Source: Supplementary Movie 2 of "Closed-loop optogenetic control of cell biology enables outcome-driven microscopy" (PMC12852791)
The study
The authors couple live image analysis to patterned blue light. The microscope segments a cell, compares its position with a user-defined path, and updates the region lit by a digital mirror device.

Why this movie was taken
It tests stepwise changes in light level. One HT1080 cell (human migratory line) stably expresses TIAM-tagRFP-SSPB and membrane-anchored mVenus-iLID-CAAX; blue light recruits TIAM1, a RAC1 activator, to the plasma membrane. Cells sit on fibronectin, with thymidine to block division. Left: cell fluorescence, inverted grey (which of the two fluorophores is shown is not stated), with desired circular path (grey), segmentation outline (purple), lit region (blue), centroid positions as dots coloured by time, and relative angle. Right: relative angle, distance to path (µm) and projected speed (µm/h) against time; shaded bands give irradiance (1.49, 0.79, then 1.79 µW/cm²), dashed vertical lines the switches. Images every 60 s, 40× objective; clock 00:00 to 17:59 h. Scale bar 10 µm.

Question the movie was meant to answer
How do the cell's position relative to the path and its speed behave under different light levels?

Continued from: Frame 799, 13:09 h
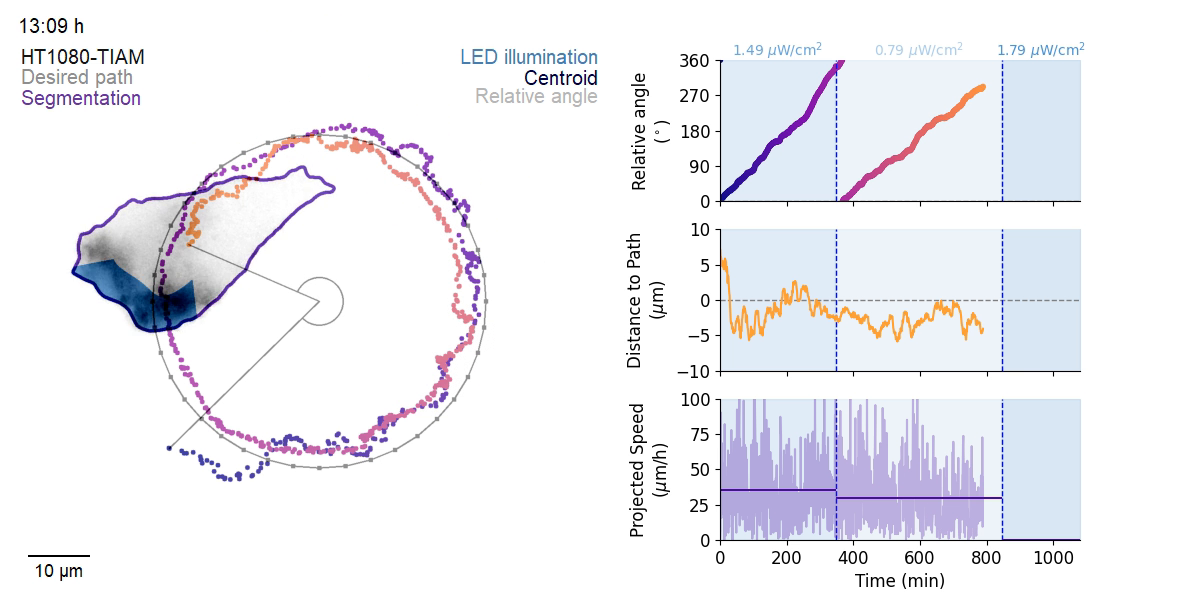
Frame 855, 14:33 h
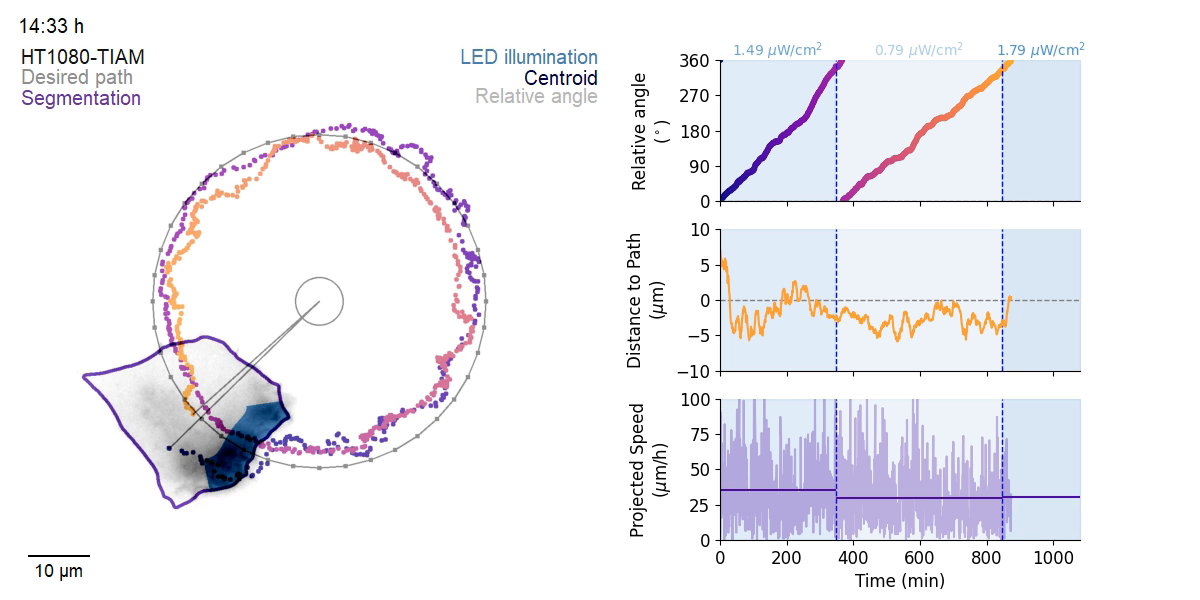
The cell has almost completed its second lap, and about half an hour of brighter light, now 1.79 µW/cm², has not clearly made it faster. It covers about 42° at roughly 21 µm/h before the switch near 14:05, then 23° at about 23 µm/h; the plotted mean barely rises, from 30 to 31 µm/h.

Before the switch, the front widens and sends out an unlit outer lobe while the tail stays held. An apparent shortening at 13:35 reverses by 13:51, so the outline probably missed faint tail. After the switch, the cell's shape changes sooner than its speed: the rear draws in roughly 13 µm by 14:17 and the spread area falls from about 620 to 500 µm². Both fit adhesion release, perhaps helped by stronger RAC1 input, although dim light also allowed such retractions.

By 14:33 dense signal concentrates along one smooth, lit front. Stronger TIAM1 recruitment and RAC1 activity could explain that, but a similar front formed at 13:35. The return to the path partly reflects the lost inner tail and an extended, unlit outer corner, so better steering is unproven.

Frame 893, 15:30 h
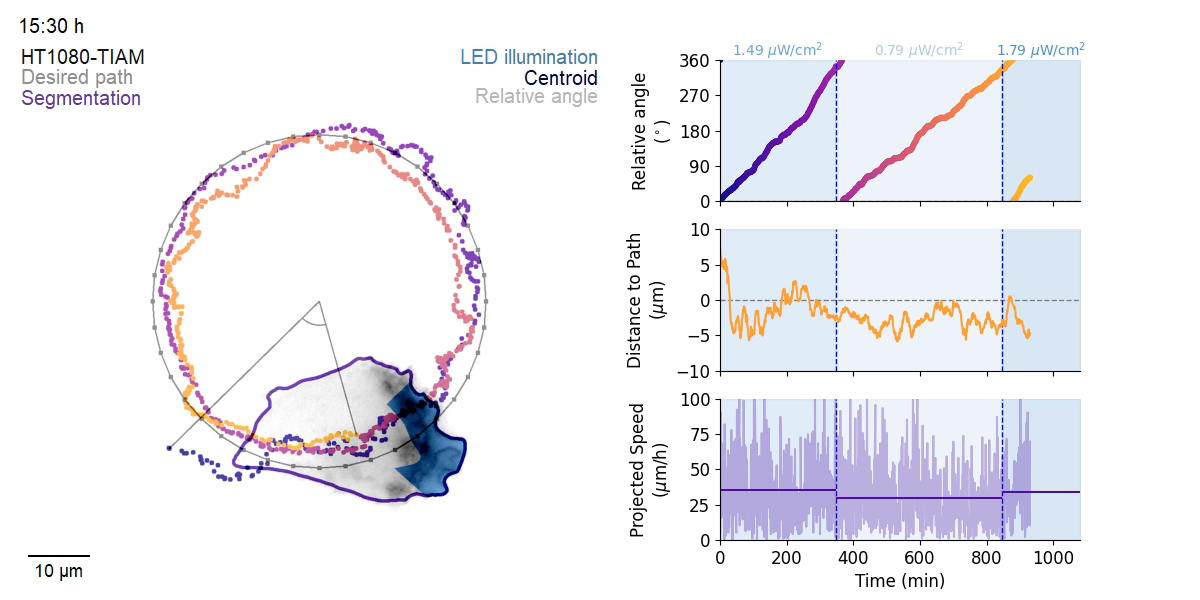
The cell releases its rear and makes a sustained run at 1.79 µW/cm², covering about 64° of the path at roughly 32 µm/h. It starts slowly until 14:42, while the outer rear corner holds. By 14:54 that corner has drawn in about 13 µm, consistent with adhesion release, and the now compact cell advances near 40 µm/h until 15:12. Unlike after many earlier releases, the front keeps pace, gaining about 11 µm from 14:59 to 15:12. That fits stronger TIAM1 recruitment and RAC1-driven actin assembly, although similar runs occurred at the lower irradiances.

The plotted mean reaches about 34 µm/h against 30 in dim light, so the lack of speed-up I noted at 14:33 was probably too early a reading; one cell cannot settle it. Tracking does not improve: losing the outer corner helps return the centroid to roughly 5 µm inside the path, as I suspected. By 15:30 the cell is stretching again, with a lit lobe outside the circle and a tapering tail, and progress eases to about 25 µm/h.

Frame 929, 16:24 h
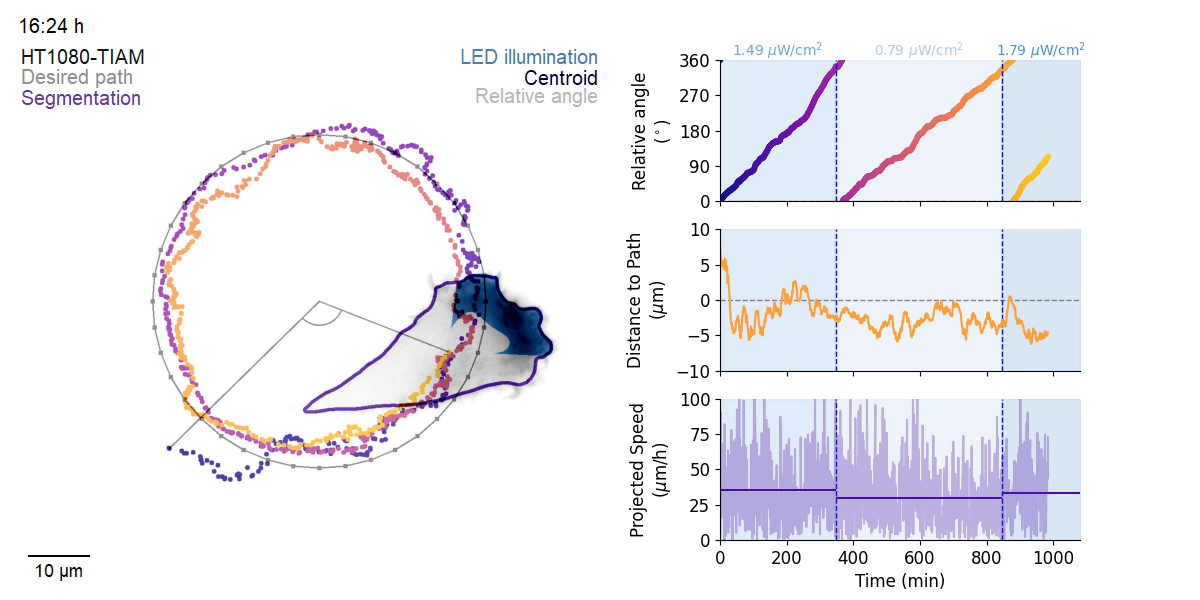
The cell keeps advancing at 1.79 µW/cm² even while its rear is held. It covers about 53° of the path, roughly 28 µm/h. It is slow until 15:38, as a pale, unlit lobe on its outer flank appears briefly, then runs evenly near 31 µm/h. The rear draws in about 10 µm by 15:56, then stays almost fixed until 16:15, probably held by adhesions. Meanwhile the lit front gains about 14 µm by 16:24, stretching the cell to roughly 42 µm.

Earlier stretches like this nearly stalled the centroid in dim light, so my view that rear release sets the pace needs softening. Stronger TIAM1 recruitment and RAC1 activity could let the front pull ahead, though the narrowing tail also moves the centroid forward.

Dense signal on the unlit outer corner at 15:56 to 16:06 fades by 16:24 as it concentrates in the newly lit front, suggesting the light still picks the winner. The centroid stays about 5 µm inside, with the front beyond the circle and the tail within, so brighter light has not tightened tracking.

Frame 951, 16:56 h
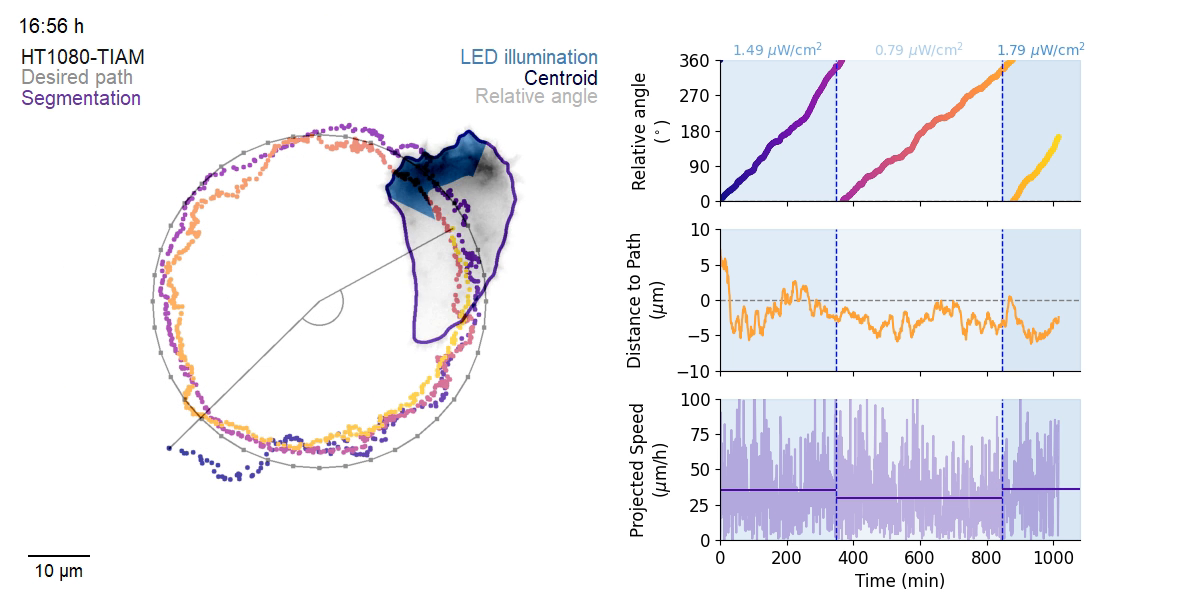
The cell makes its most sustained fast run at 1.79 µW/cm², with front and rear moving together. It covers about 50° of the path in 32 minutes, roughly 44 µm/h, and the lit front gains a similar 23 µm or so. So this is real travel rather than mainly a centroid shift from losing the tail, and it fits strong light-recruited TIAM1 and RAC1-driven actin assembly.

The rear lets go in two steps. The inner tail draws in about 12 µm from 16:30 to 16:41 while the outer rear corner holds. That corner is gone by 16:48, and pace rises from about 33 to 55 µm/h. Adhesion release therefore probably still gates speed, even with a vigorous front.

A small, unlit outer lobe at 16:48 is absorbed by 16:51, so the light still favours one front. The offset eases to about 3 µm as the inner tail shortens. The plotted mean reaches 36 µm/h, matching 1.49 µW/cm², where an equally fast run occurred; a dose effect remains plausible but unproven.

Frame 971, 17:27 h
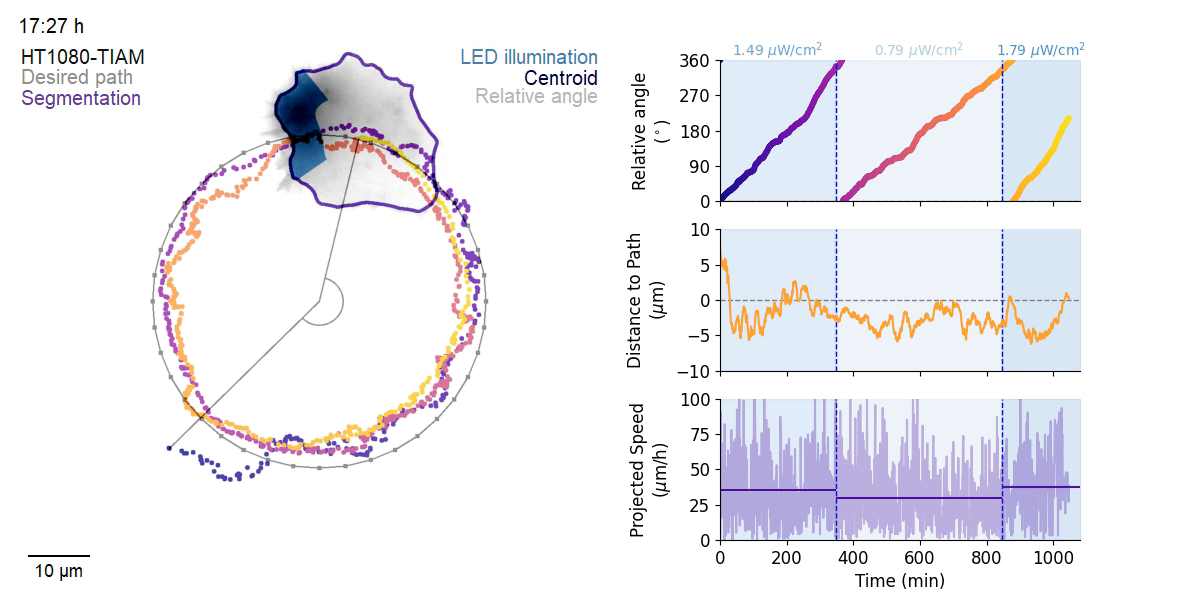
The cell keeps up its fast run at 1.79 µW/cm², covering another 48° of the path at about 44 µm/h and easing only near the end. Front and rear each gain roughly 20 µm or more. The rear now retracts continuously, quickening from about 0.5 to 1 µm/min, so adhesions probably turn over in step with frontal actin assembly rather than holding and snapping free.

At 17:05 a narrow lit spur leads the front, and the lamellipodium fills in behind it by 17:11. Dense signal and a spike on the unlit outer corner fade as the lit sector turns inward, suggesting renewed TIAM1-driven RAC1 activity there. By 17:27 the cell is a compact fan.

The centroid reaches the path, helped by the lost inner tail and broad outer flank. Net pace is about 28, 20 and 33 µm/h across the three light levels, and the plotted mean, near 38, now slightly exceeds its 1.49 µW/cm² value. This strengthens a dose effect, though one cell cannot exclude drift over time.

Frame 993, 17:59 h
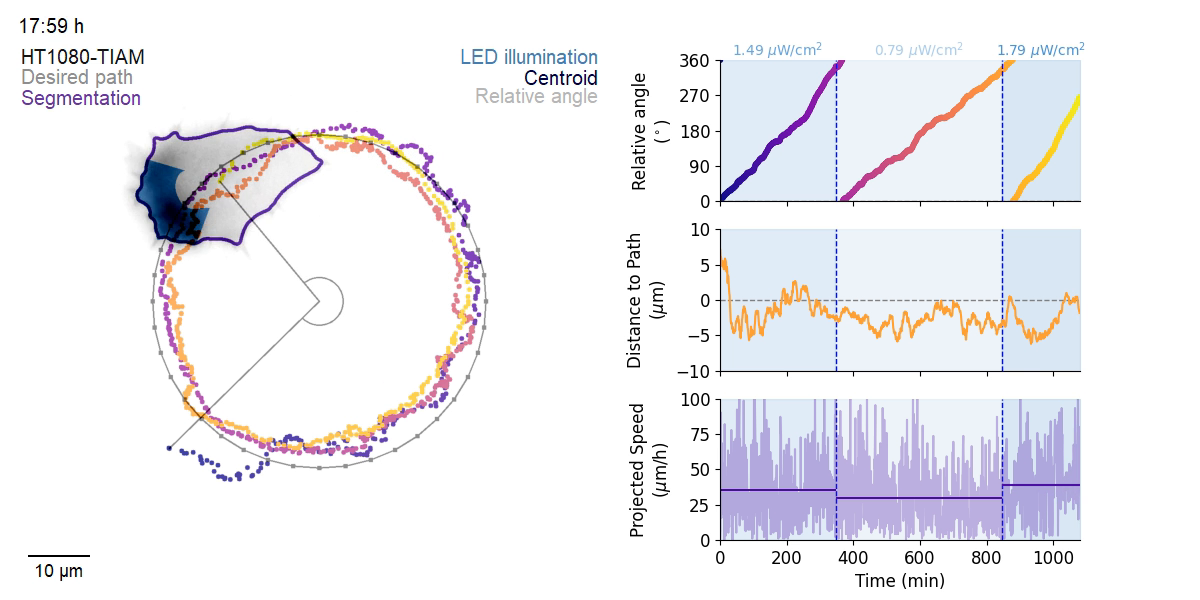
The cell ends the movie still running at 1.79 µW/cm², covering another 53° or so at about 47 µm/h, with front and rear each gaining roughly 20 µm. A cleft in the lit front fills in by 17:36, then the rear narrows the fan into a teardrop without stalling, so adhesion turnover probably keeps pace with RAC1-driven protrusion. A dense ruffle on the unlit outer corner at 17:47 fades, and the front catches up with an inner lobe by 17:59.

Net pace is now about 28, 20 and 35 µm/h across the three steps, following irradiance. The dip and recovery argue against steady drift, but slow spontaneous fluctuation in one cell remains possible. Fast runs began well after the last switch, far later than iLID photochemistry would need, suggesting adhesion or polarity also had to adjust. Distance stays within about 2 µm, but was 5 µm earlier at this irradiance, so position probably reflects cell shape more than light level.

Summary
Blue light recruits TIAM1 to one edge of this HT1080 cell, presumably activating RAC1 and branched actin assembly there. The software keeps moving the lit sector along the circle, and the cell renews its front to match. At 00:00 several edges ruffle, and within two minutes the lit edge extends. Over the next half hour the far margin withdraws, the spread area falls by almost half, and one dense front forms. The cell then completes about 2.7 laps by 18 h without losing guidance. Its front protrudes fairly steadily, but its rear often holds, stretching the cell before retracting by roughly 10 µm (02:30, 09:17, 12:15), probably as adhesions release.

At 1.49 µW/cm² it makes about 28 µm/h net, including a run near 45 µm/h at 04:24–05:09. At 0.79 µW/cm², from about 05:50, it still turns with the light but averages about 20 µm/h and is typically longer (about 40 µm, against 33–34 µm in brighter light). At 1.79 µW/cm², from about 14:05, the tail shortens within 15 minutes but speed rises later. From 16:24 to 17:59 it runs at 44–47 µm/h, with front and rear moving together.

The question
The movie answers this partly. Steering persists at all three irradiances, through 17:59. Mean projected speed follows irradiance, at about 36, 30 and 39 µm/h, and net pace agrees (28, 20 and 35 µm/h). The final frame shows this best, in the shallower middle slope of the angle plot. However, one cell saw each level once, in fixed order, and pace varied about twofold at constant light (05:09), so dose dependence is plausible but unproven. Nor does irradiance set absolute speed: in the paper's constant-light movie another cell makes about 75 µm/h at only 0.23 µW/cm².

Position shows no clear dependence. After the first half hour the centroid stays within about 6 µm of the path, usually inside, with mean offsets of about −1.5, −2.8 and −2.7 µm. At 1.79 µW/cm² it reaches both nearly −6 and about 0 µm (15:30, 17:59).

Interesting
The rear seems to gate speed. The centroid stalls while the tail holds and surges as it shortens (09:05–09:17, 16:30–16:48), although tail loss itself shifts the centroid and faint tails are outlined unevenly. Larger spread area goes with slower travel, and shape separates dim from brighter light more clearly than speed does. Weak RAC1 input might therefore act partly through the rear: in neutrophil-like cells, local Rac activation raises membrane tension and activates Rho at the opposite side [PMC13279283]. I am fairly confident of the cycle, less of its cause. Imaging paxillin, myosin and RhoA, and varying fibronectin density or ROCK activity, would test it.

Speed lags the last switch. Sustained runs begin about 50 minutes later (14:54), far slower than iLID activation, which takes seconds in other cells [PMC10393062], so adhesion or polarity may need to adjust. Confidence is low, as similar runs arose spontaneously. Repeated steps in randomised order, with a RAC1 activity sensor, would separate delay from chance.

Unlit flanks produce lobes and dense signal that usually fade as the lit front wins (07:06–07:17, 16:48–16:51). This suggests competition, perhaps through membrane tension, which limits secondary fronts in neutrophils [PMC4900667], or limited actin regulators. I am moderately sure of the competition, not the mechanism. Lighting two edges unequally while measuring tension and RAC1, with a membrane control separating TIAM recruitment from folds, could test it.

